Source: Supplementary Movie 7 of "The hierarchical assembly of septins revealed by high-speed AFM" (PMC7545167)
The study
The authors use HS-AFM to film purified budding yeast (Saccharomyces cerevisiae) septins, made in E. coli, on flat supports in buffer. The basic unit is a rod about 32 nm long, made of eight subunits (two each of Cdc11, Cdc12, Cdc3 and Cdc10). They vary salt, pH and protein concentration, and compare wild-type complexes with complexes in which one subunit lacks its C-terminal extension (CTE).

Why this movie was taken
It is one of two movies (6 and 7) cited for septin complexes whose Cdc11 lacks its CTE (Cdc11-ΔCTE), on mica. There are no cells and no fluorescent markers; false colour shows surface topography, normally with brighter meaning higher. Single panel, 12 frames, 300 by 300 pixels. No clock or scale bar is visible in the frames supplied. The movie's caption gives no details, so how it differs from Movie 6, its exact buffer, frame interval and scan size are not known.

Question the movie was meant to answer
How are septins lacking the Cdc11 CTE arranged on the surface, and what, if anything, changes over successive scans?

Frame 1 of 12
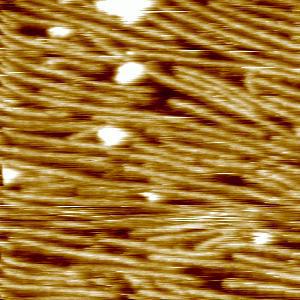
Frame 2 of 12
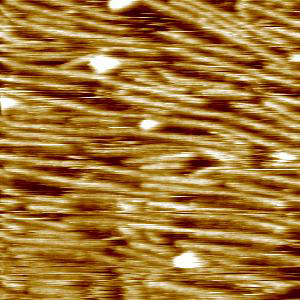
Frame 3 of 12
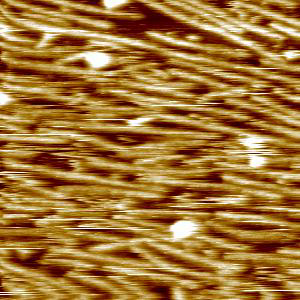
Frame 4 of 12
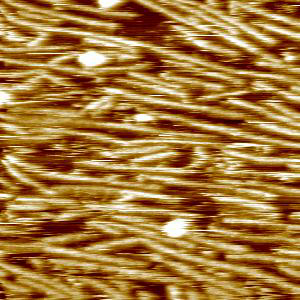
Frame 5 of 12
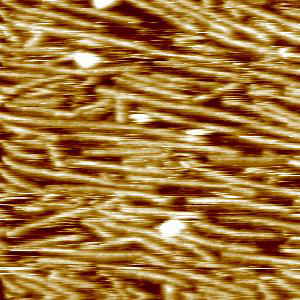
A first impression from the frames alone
The septin layer loses directional order without losing coverage. Seen: the first scan shows long filaments fanning in one general direction. From frame 4 on, oblique and crosswise stretches appear, and they are common by frames 7 and 11, while low ground shows no clear trend. Established: a crowded layer of stiff filaments on a surface usually keeps or improves its alignment as it anneals. Inference: this layer moves away from alignment at roughly constant coverage. That could mean end-to-end or lateral contacts break into shorter pieces that can rotate, or that the scanning tip disturbs the layer. The change in order is more informative than the individual gains and losses.

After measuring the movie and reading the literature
Repeatedly scanned mutant septin layer loses some alignment
In both available movies of one mutant yeast septin, a tightly aligned layer of filaments becomes moderately less aligned over successive microscope scans, probably because filaments break, although what causes the change was not tested.

First, what could not be tested: these movies contain no unscanned neighbour, no series at different tip forces and no finished wild-type layer scanned in the same way. They can show that order changes, not what causes it.

Septins lacking the Cdc11 tail start as a dense sheet of long, nearly parallel filaments. In 2 of 2 movies of this mutant the sheet becomes less orderly. In Movie 7 the order parameter falls from 0.944 to 0.884; in Movie 6 from 0.955 to 0.902. The fall persists in a drift-registered patch. Noise, streaks, row jitter, blur and contrast added to the first frame never bring order below 0.934. The change is moderate. There is none between the first two scans, Movie 7 levels off after frame 7, the main direction survives, and truly crosswise filaments stay at a few per cent. Coverage is mostly kept, with slightly larger gaps in Movie 7 and 7% less filament length in Movie 6.

The reader's idea that filaments break into pieces that turn is plausible. In Movie 7 the density of filament ends rises beyond every degraded control; in Movie 6 the rise is no larger than noise can produce. Misoriented segments are short, but the few present at the start were equally short. The paper supplies the strongest support: it cites these movies for mutant filaments that are 'more fragile and often dissociated during HS-AFM scanning'.

Whether the tip does it is inference. Material that drifted into view stayed ordered at the right edge of Movie 7, but not at its bottom edge nor in Movie 6. Spontaneous loosening of a weak layer remains a serious rival.

I also saw stray filaments leaning mainly to one side in Movie 7. After each frame is re-centred, the two tails end at 9.8% and 3.9% there, but at 6.2% and 4.6% in Movie 6, where jitter can imitate the tilt. I keep it only as a weak lead.

The source paper gives one averaged alignment value for the mutant, similar to wild type (Fig. 4d), and I found no plot of order against scan number. Tip disruption of molecular bonds under gentle imaging is known from PMC7496922. What remains new is the measured decay of order in two movies of one mutant, an expected consequence of a reported fragility. The practical lesson is modest: measure this mutant's alignment in early scans, and include an unscanned neighbour.

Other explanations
1. Spontaneous loosening (buffer, rinsing, intrinsic weakness of the mutant), with scanning incidental: about 30%. For: newly entered areas are not consistently protected. The general Methods name 150 mM KCl imaging buffer and various assembly salts, and wild-type alignment is poorer at low KCl (Fig. 1e); the buffer for Movie 7 is unknown. Against: the authors' own attribution to scanning. Could act with the tip.

2. Image degradation (streaks, noise, jitter, stretch): about 5% for the loss of order, since controls stay at S 0.934 or above (0.921 for a stretch that did not occur) against late 0.884 and 0.902. It remains a strong rival for the Movie 6 fragmentation index and Movie 6 one-sidedness.

3. New septins landing in gaps: about 10% as main cause. For: short rods seen in and near gaps. Against: no net gain of filament length in Movie 6 and only about 5% in Movie 7.

4. Disordered neighbouring material drifting in: about 5%. Against: the loss persists in the registered patch.

Scores overlap where causes can act together.

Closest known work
PMC7545167 (source, opened; nearest): same movies, same fragility during scanning; lacks the frame-by-frame loss of orientational order.
PMC7496922 (opened): the HS-AFM tip disrupts streptavidin-biotin binding on DNA origami even under gentle scanning, more at some line rates, and lateral forces may matter. Same kind of effect with proper scan-parameter tests; no filaments or alignment.
PMC7914567 (opened): HS-AFM of FtsZ on mica sees fission and parallel arrangement of filaments; different protein, no progressive loss of order in the passages read.
PMC10077026 (opened in passages): review that describes HS-AFM as having low invasiveness; no matching case in those passages.
Left as new: only the measured time course of the loss of order in 2 movies of one mutant. Other search hits were not opened.

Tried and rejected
General one-sided tilt: withdrawn as a two-movie result after the re-centred and jitter controls; the tile bootstrap (Movie 7 0.028-0.118, Movie 6 0.030-0.053) used the initial director and independent tiles, so it overstates the case. Fragmentation measured in Movie 6: not separable from noise. Vertical drift compression of frame 1: rejected by uniform patch shifts. Dose comparison from drift: mixed. Locating Movie 7 within Movie 6: no match, best correlation 0.168. Wild-type control from Movies 4 and 5: unsuitable. Frequent crosswise filaments: not supported.

